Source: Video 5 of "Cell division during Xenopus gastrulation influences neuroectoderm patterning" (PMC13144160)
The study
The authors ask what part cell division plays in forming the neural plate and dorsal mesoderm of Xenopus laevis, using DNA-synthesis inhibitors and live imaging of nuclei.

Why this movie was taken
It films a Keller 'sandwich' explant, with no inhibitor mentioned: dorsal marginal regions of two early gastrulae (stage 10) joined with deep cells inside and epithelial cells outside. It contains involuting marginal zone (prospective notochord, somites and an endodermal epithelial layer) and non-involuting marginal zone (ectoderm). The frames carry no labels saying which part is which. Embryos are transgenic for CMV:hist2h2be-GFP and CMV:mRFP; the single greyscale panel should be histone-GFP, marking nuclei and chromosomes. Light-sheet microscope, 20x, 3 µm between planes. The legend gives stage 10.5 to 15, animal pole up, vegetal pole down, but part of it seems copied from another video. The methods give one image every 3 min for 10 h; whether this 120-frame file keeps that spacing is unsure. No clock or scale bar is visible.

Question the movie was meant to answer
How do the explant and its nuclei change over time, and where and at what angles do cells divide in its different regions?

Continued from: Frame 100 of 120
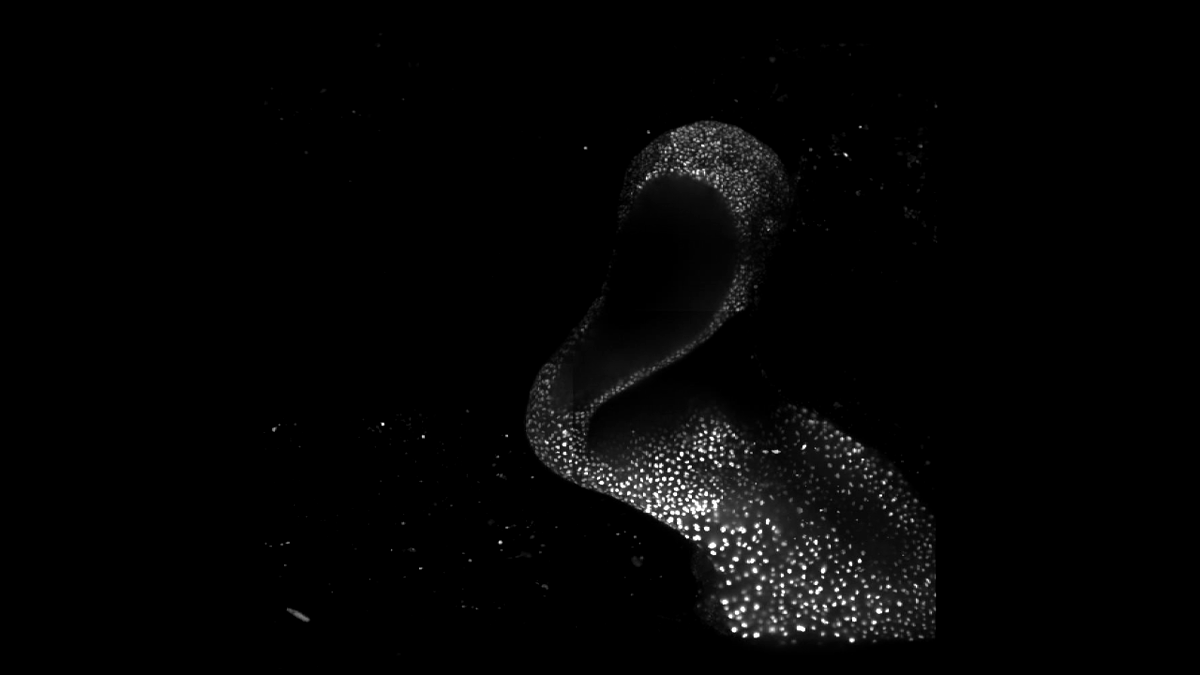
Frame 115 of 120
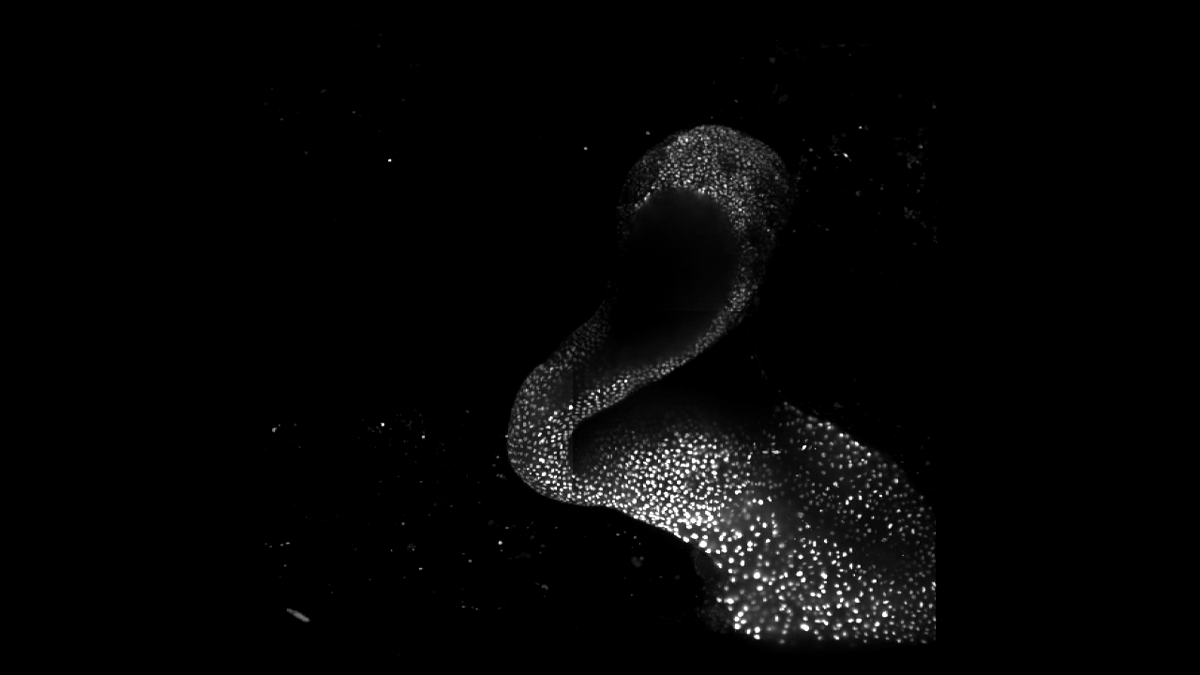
The marginal tissue keeps buckling, and it now also turns more of its surface toward the objective. The elbow pushes outward by about a third of its own width without thinning, while the ends hardly separate. The inner strand, only a few nuclei across at frame 100, broadens and shows several rows, most clearly from about frame 105, so its earlier thinning was probably an edge-on view rather than lasting stretch. Nuclei also fill in along the outer flank above the elbow, and the crest's inner border creeps downward, shrinking the nucleus-free oval from both ends. Rolling or a flattening dome explains this better than cell division.

Beside the lobe, the crowded patch loses its peak and rounds into an even mound extending toward the elbow. Its straight edge stays nearly fixed, so I overread it as two populations: a tile seam may sharpen it, although nuclear spacing still differs across it.

Division is plain in the prong at frame 106: a bright nucleus condenses into a short bar for three frames, then parts into two daughters that move apart about 65° off the prong's axis. So not every division there follows the tissue's length. A few bright nuclei in the crowded elbow could also be mitotic, but I cannot follow any of them with confidence into paired sets.

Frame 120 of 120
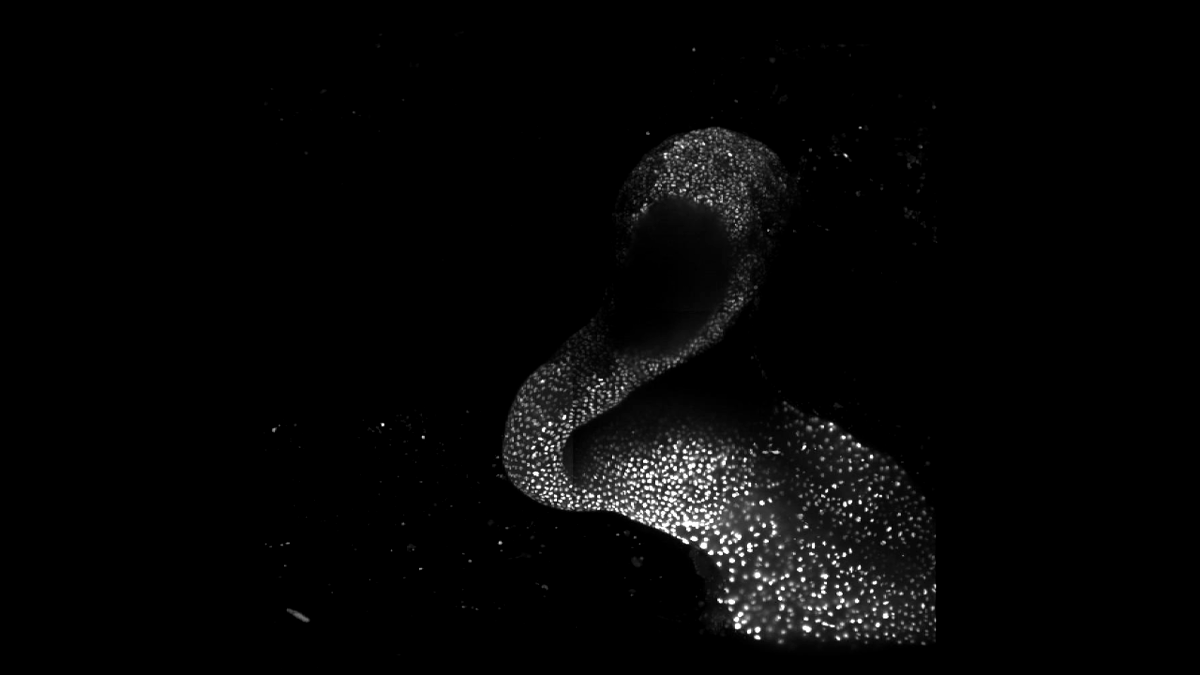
The marginal tissue is still buckling and rolling as the movie ends. The elbow's outer margin advances slightly, and its inner margin pulls back by a similar or slightly larger amount, so the bend moves as a whole without marked thinning. The elbow's inner margin slides off a straight edge that stays behind, which confirms that edge as a tile seam. Beside the elbow, the inner strand broadens and its nuclei meet those of the outer flank, while the crest's inner border creeps down, so the nucleus-free oval keeps shrinking from both ends. A flattening or turning surface explains this speed better than new cells.

Across the movie, a broad explant has become a long, folded one. Nuclei in its neck, and later in its lobe, spread lengthwise while closing up across, which fits convergent extension constrained by two bulky ends. Bending and unfolding contribute, and intercalation is only hinted at by neighbouring nuclei parting in the lobe. Small, dense animal nuclei still grade into large, sparse vegetal ones. I can follow no division in these last frames. Earlier ones are readable in the lobe and prong, where ten of fourteen pairs separated within about 35° of the long axis; the crest and elbow are too crowded to give angles.

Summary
A Keller sandwich holds the frog's dorsal axis-forming tissue. In other such explants, marginal cells intercalate mediolaterally, narrowing and lengthening the tissue, while division adds smaller cells. Timing is given by frame because the interval is uncertain (120 frames at 3 min would be 6 h). At frame 1 the explant was broad, grading from small, dense nuclei (probably ectoderm) to large, sparse ones (probably vegetal endoderm). By frame 28 the ectodermal part had bulged while the vegetal part rounded into a lobe with a pit. Between about frames 28 and 55 the neck narrowed, the pit opened and the lobe stretched into a prong, which ran out of the field from about frame 60. From about frame 55 the neck bowed into an elbow that pushed outward to the end, while the ectodermal dome became much narrower. Nuclei followed in the neck spread lengthwise by about a third and closed up by about a sixth between frames 55 and 70, and lobe nuclei did the same more slowly up to frame 115. This fits convergent extension buckling between two bulky ends, although unfolding and rolling also changed the outline. Neighbouring nuclei part in the lobe more than an even stretch explains, which hints at intercalation but could also be layers sliding.

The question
The movie answers this in part. It shows clearly how the explant changes shape: broad at frame 1, two-part at 28, narrow-necked and elongated at 55, and folded at 100 and 120. Animal nuclei stay small and dense and vegetal ones larger and sparser, with crowding beside the lobe from about frame 70. Division can be read where nuclei are well spaced: they flatten into plates for two or three frames and then part into daughters. I could follow about twenty with varying confidence, best at frames 23, 43, 57, 62, 82 and 106. Fourteen lay in the lobe and prong between frames 43 and 106; ten separated within about 35° of its long axis and two at more than 60°. That leans along the extension but is too few to be firm. A few more lay in the neck and knob. The dense crest and elbow are too crowded to follow, so their lack of readable divisions is not evidence that cells there do not divide. Regions are unlabelled, so rates cannot be compared between them.

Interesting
First, the neck bends into an elbow that keeps its width (frames 55–120). The extending tissue may be compressed by its bulky ends, or its two sides may extend unequally. I am confident of the bend, not its cause. Trimming the ends, or laser cuts on each side of the elbow, would separate these.

Second, most readable prong divisions lie near the axis of extension. Stretched Xenopus animal caps also bias divisions, with 52% within 30° of the stretch axis against 36% unstretched, through cell shape [PMC6381790]. Here extension may shape the cells and so steer division, or division may help extension, or the sample may mislead. Confidence is low; membrane-RFP cell shapes, more explants and a division inhibitor would distinguish these.

Third, the pit deepens, then opens as the prong forms (frames 20–55), and the ectodermal dome later roughly halves in width while its crest nuclei keep nearly the same spacing. A curled edge may simply relax and a fluid-filled dome deflate and roll out of view; simple in-plane crowding would have packed the nuclei closer. Confidence is moderate for the shapes, low for the causes; membrane-RFP sections and puncturing the dome would test them.

